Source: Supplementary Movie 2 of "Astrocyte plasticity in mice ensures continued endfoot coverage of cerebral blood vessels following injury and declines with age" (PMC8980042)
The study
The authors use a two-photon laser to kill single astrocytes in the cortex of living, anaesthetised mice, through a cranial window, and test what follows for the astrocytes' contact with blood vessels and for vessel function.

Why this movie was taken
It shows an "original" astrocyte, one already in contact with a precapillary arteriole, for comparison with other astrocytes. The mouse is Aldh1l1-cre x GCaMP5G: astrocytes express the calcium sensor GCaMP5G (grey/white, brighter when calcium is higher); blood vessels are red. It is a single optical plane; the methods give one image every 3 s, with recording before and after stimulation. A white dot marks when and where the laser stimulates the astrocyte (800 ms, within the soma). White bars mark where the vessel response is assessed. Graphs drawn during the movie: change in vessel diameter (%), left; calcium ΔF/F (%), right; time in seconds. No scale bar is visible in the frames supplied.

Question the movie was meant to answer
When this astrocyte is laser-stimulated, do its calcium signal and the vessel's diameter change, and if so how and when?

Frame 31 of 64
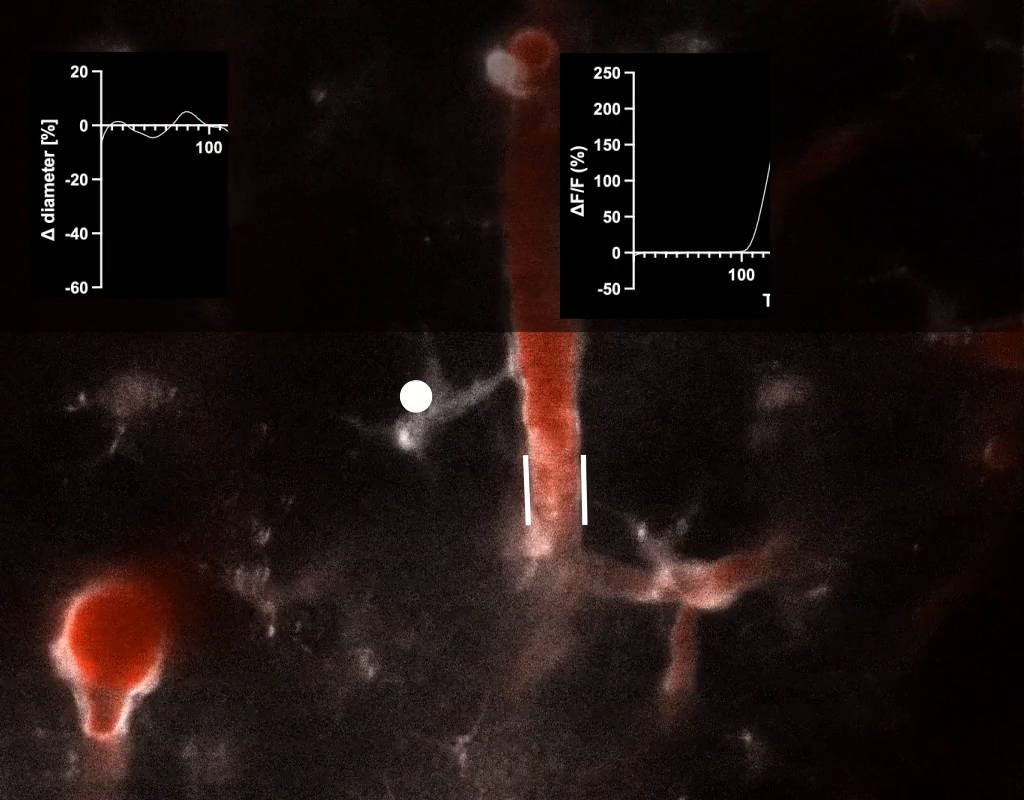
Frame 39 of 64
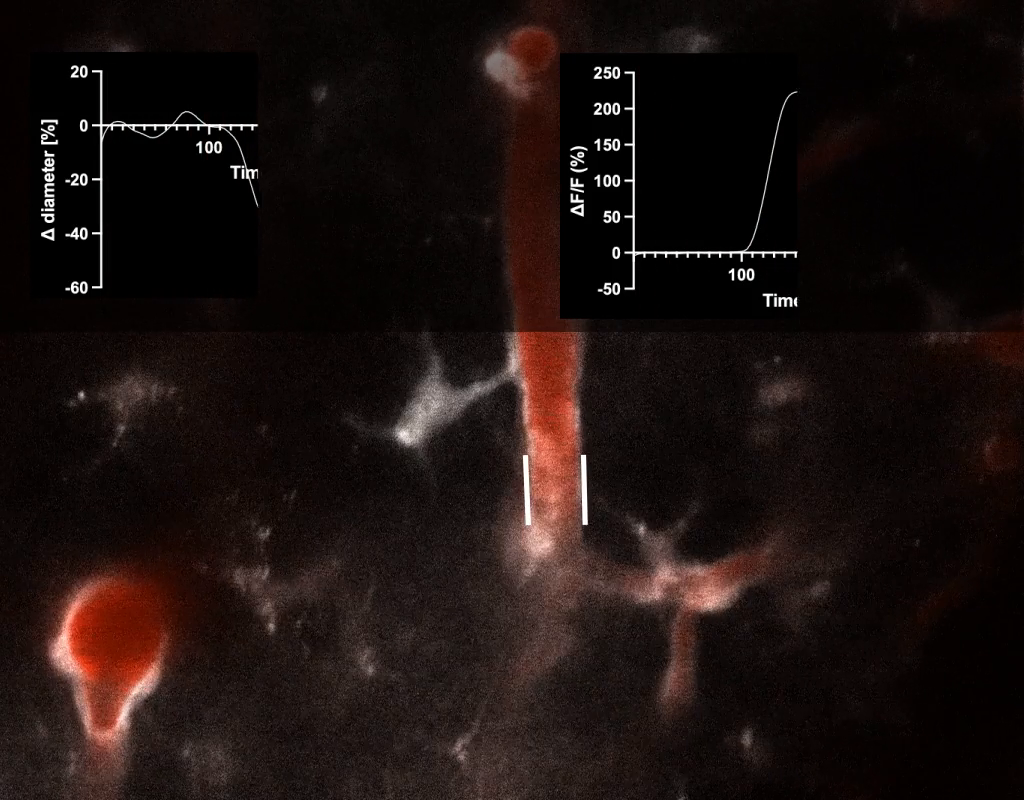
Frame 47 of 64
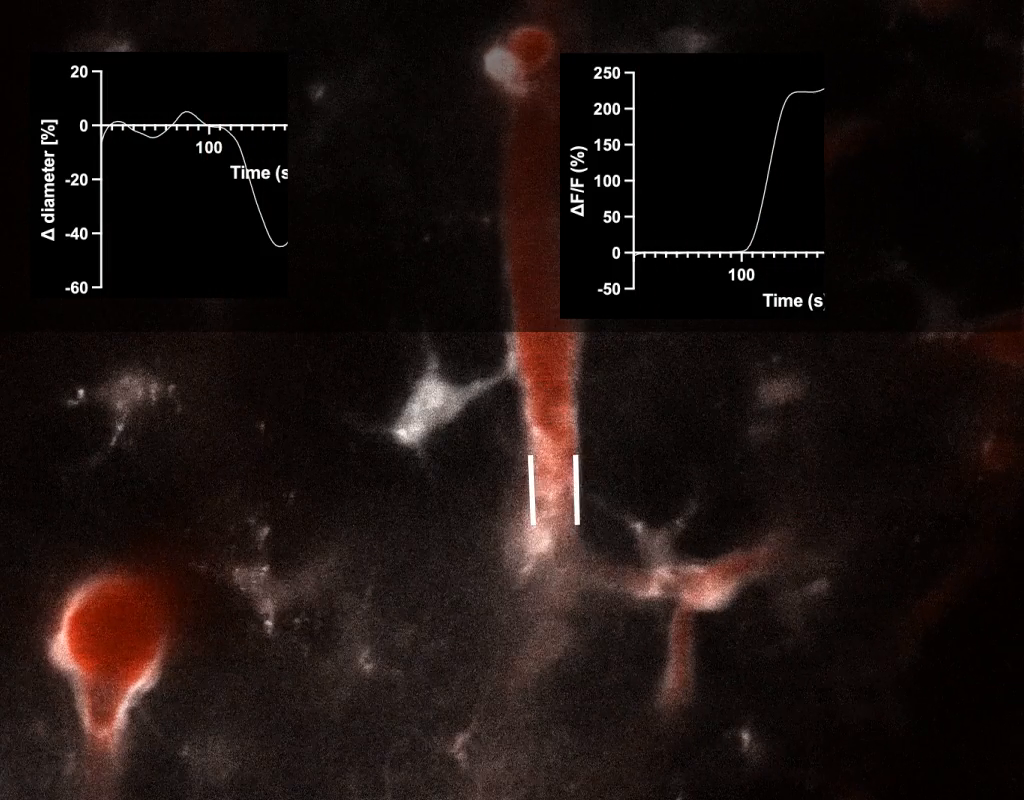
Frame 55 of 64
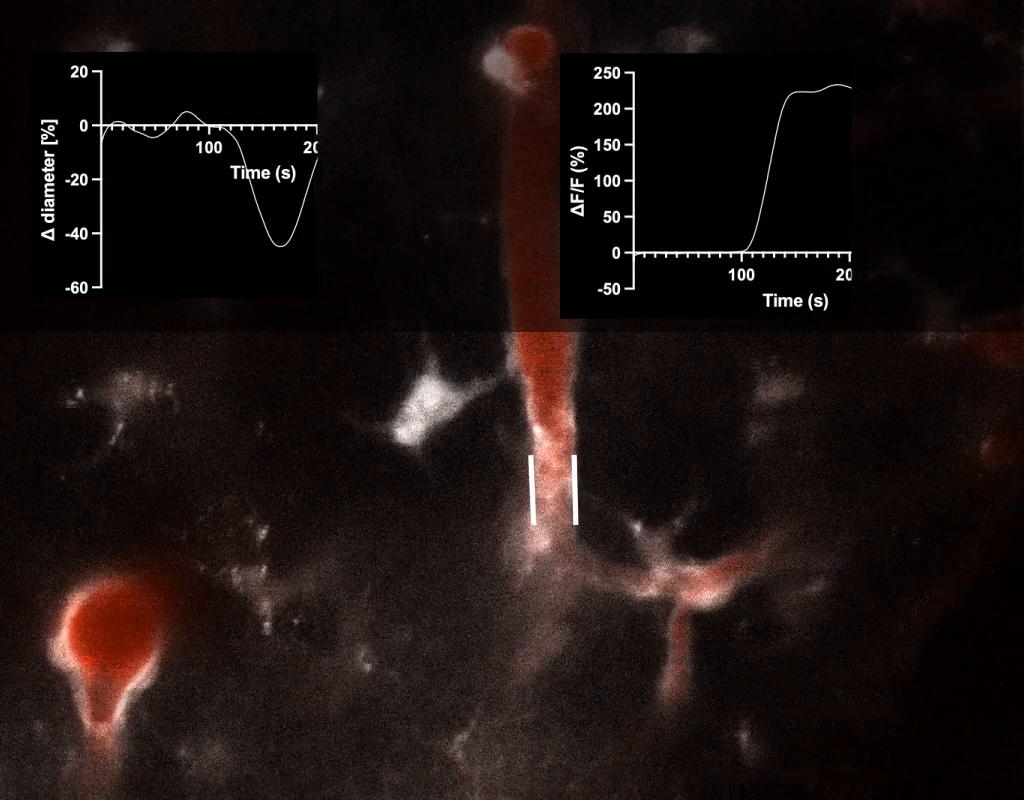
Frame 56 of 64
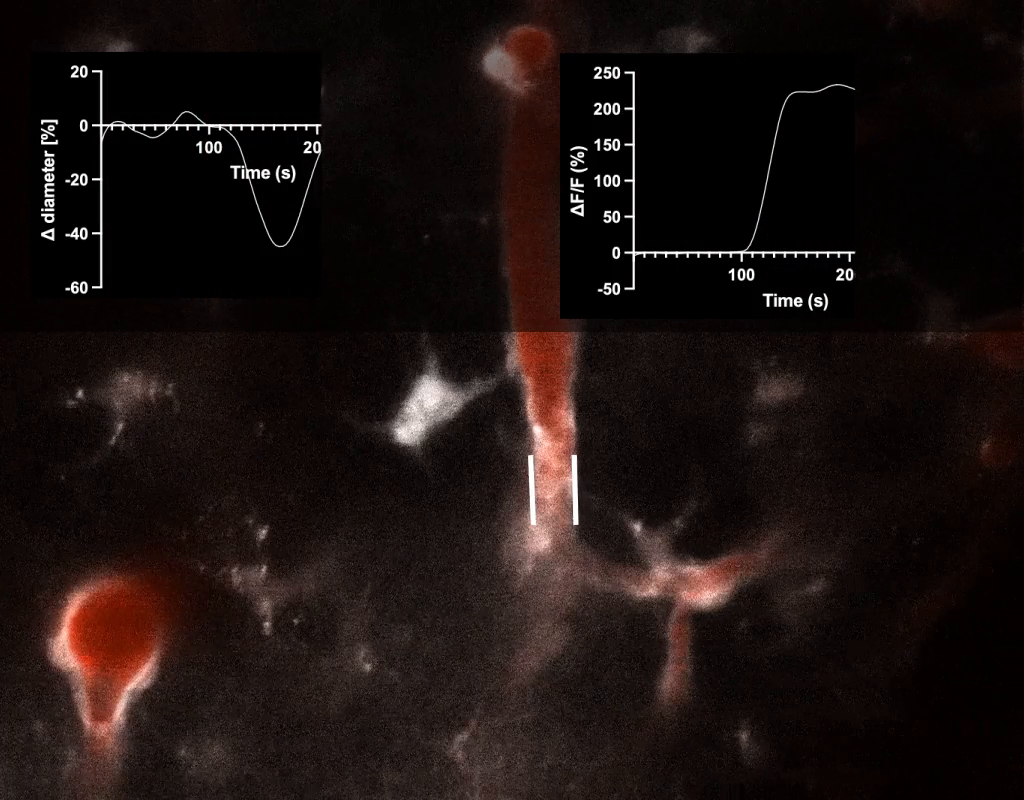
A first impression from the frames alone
The calcium signal shifts from the process to the soma, with early loss near the wall. Seen: in the first post-laser picture the process roughly doubles in brightness while the soma rises by about half. Later the soma reaches about three times its pre-laser level, whereas the process near the wall falls back to about its pre-laser level when the vessel is tightest. Inference: the perivascular compartment may have its own brief calcium signal, possibly ending before the vessel relaxes, with faster clearance or less entry than the soma. If so, the endfoot rather than the soma could time the vascular response. The dot covers part of the soma, and tissue creep or wall movement could carry the thin process out of focus.

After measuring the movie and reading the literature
Astrocyte's vessel branch fades while its body brightens
In one laser-hit astrocyte in a mouse brain, the branch touching a small artery brightened first and faded back near the wall while the cell body kept brightening, but tissue movement could not be ruled out and a second movie did not repeat the full fading.

The test that would decide this case, a calcium-independent marker or a z-stack, is not available, so what follows is a pattern of light in one cell.

After the laser, the parts of this astrocyte did not stay in step. The movie holds 15 different pictures. In the first one after the hit, the process to the vessel carried about twice its previous light, the soma core 1.3 times. The process rose for two more pictures, then fell; near the wall it was back at its pre-laser level by frames 49-52, when the soma stood at 3.5 times. The sheath where it lands followed the same course. The first reader's observation is therefore confirmed, with the limit that the middle of the process keeps part of its rise.

Was it focus? Neighbouring structures stayed sharp. The haze around the cell, presumably its fine branches, also rose and fell: 14 of 23 nearby patches exceeded the largest of 324 distant ones. That fits a real transient in the arbor. But two other processes of the cell stayed at 1.95 and 3.5 times their earlier level at frames 49-52. The near-complete loss was thus seen only in the process joined to a wall that was moving, and the whole cell was already fading before the laser. Movement may well deepen it.

The soma may be the abnormal part, since it took the laser. The authors could not re-stimulate such cells and allow that a dying cell released ATP. Damage was not tested here.

For the vessel, the process peaked with no visible narrowing (56 px) and was gone near the wall at the tightest point (42 px). Process brightening preceded visible narrowing in both movies. But in Movie 1 the vessel had recovered while its main process still kept about three quarters of its rise. The idea that the endfoot times the response is therefore compatible with onset in 2 of 2 movies and not supported for the end of the response.

The paper plots one calcium trace per group and does not compare compartments. The nearest known case is seizure: brief arbor and endfoot calcium with longer constriction. What remains new is the soma that stays high in a single stimulated cell while its vessel process falls, in 1 of 2 cells seen. A tdTomato channel, if recorded, would settle focus against calcium.

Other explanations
1. Local movement or focus shift at the wall, about 0.3 (raised). For: field creep about 5 px before and 6 px after the laser; wall next to the bars shifts 6-8 px at P12; pre-laser fading of soma and process; loss graded toward the wall and incomplete in 2 of 2 other processes. Against: haze falls too; attachment point moves 1-2 px; controls stay sharp.
2. Real thinning, retraction or redistribution in a dying, swelling cell, about 0.1. For: area above threshold 1798 to 3291 px; red-minus-green excess in the process 2.4 (P7), 1.7 (P12), 1.0 (P13), steady near 4 in the soma. Against: 1-2 grey levels in compressed colour, already down at P10; brightening alone enlarges the thresholded area.
3. Soma bleached by the laser, making the process look early, about 0.05: no dark spot, dot site 1.62x at P8.
4. Scaling or splicing, under 0.05: repeated frames exist, but far patches do not follow.
5. Endfoot-specific signal that times the vessel, about 0.05: order of onset fits in 2 of 2 movies; offset fails in Movie 1.

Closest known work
Nearest: PMC7566700 (opened), seizures in awake mice: arbor calcium returns rapidly to baseline, endfoot calcium is short and constriction outlasts it. Left as new: a single laser-hit cell, and a soma that stays high while the vessel process falls.
PMC7758506 (opened): soma, arbor and endfoot differ in sensory responses; physiological, follows dilation.
PMC4340203 (opened): endfoot outlasts soma in epilepsy slices, the opposite order.
PMC4424843 (opened): same reporter with tdTomato under laser injury, in microglia.
PMC6362239 (opened): laser removal of endfeet; passages read had no calcium by compartment.
PMC9364045 (title and opening only): astrocyte calcium near a lysed cell.

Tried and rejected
Soma bleaching; clipping; field-wide focus loss; global gain change. My first claim that the upper process behaves like the vessel process is withdrawn: it keeps about twice its P7 level. Red-minus-green as tdTomato stand-in: undecided. Process-to-soma delay: too coarse, about 15 s per picture. Process fading as the timer of relaxation: contradicted by Movie 1.

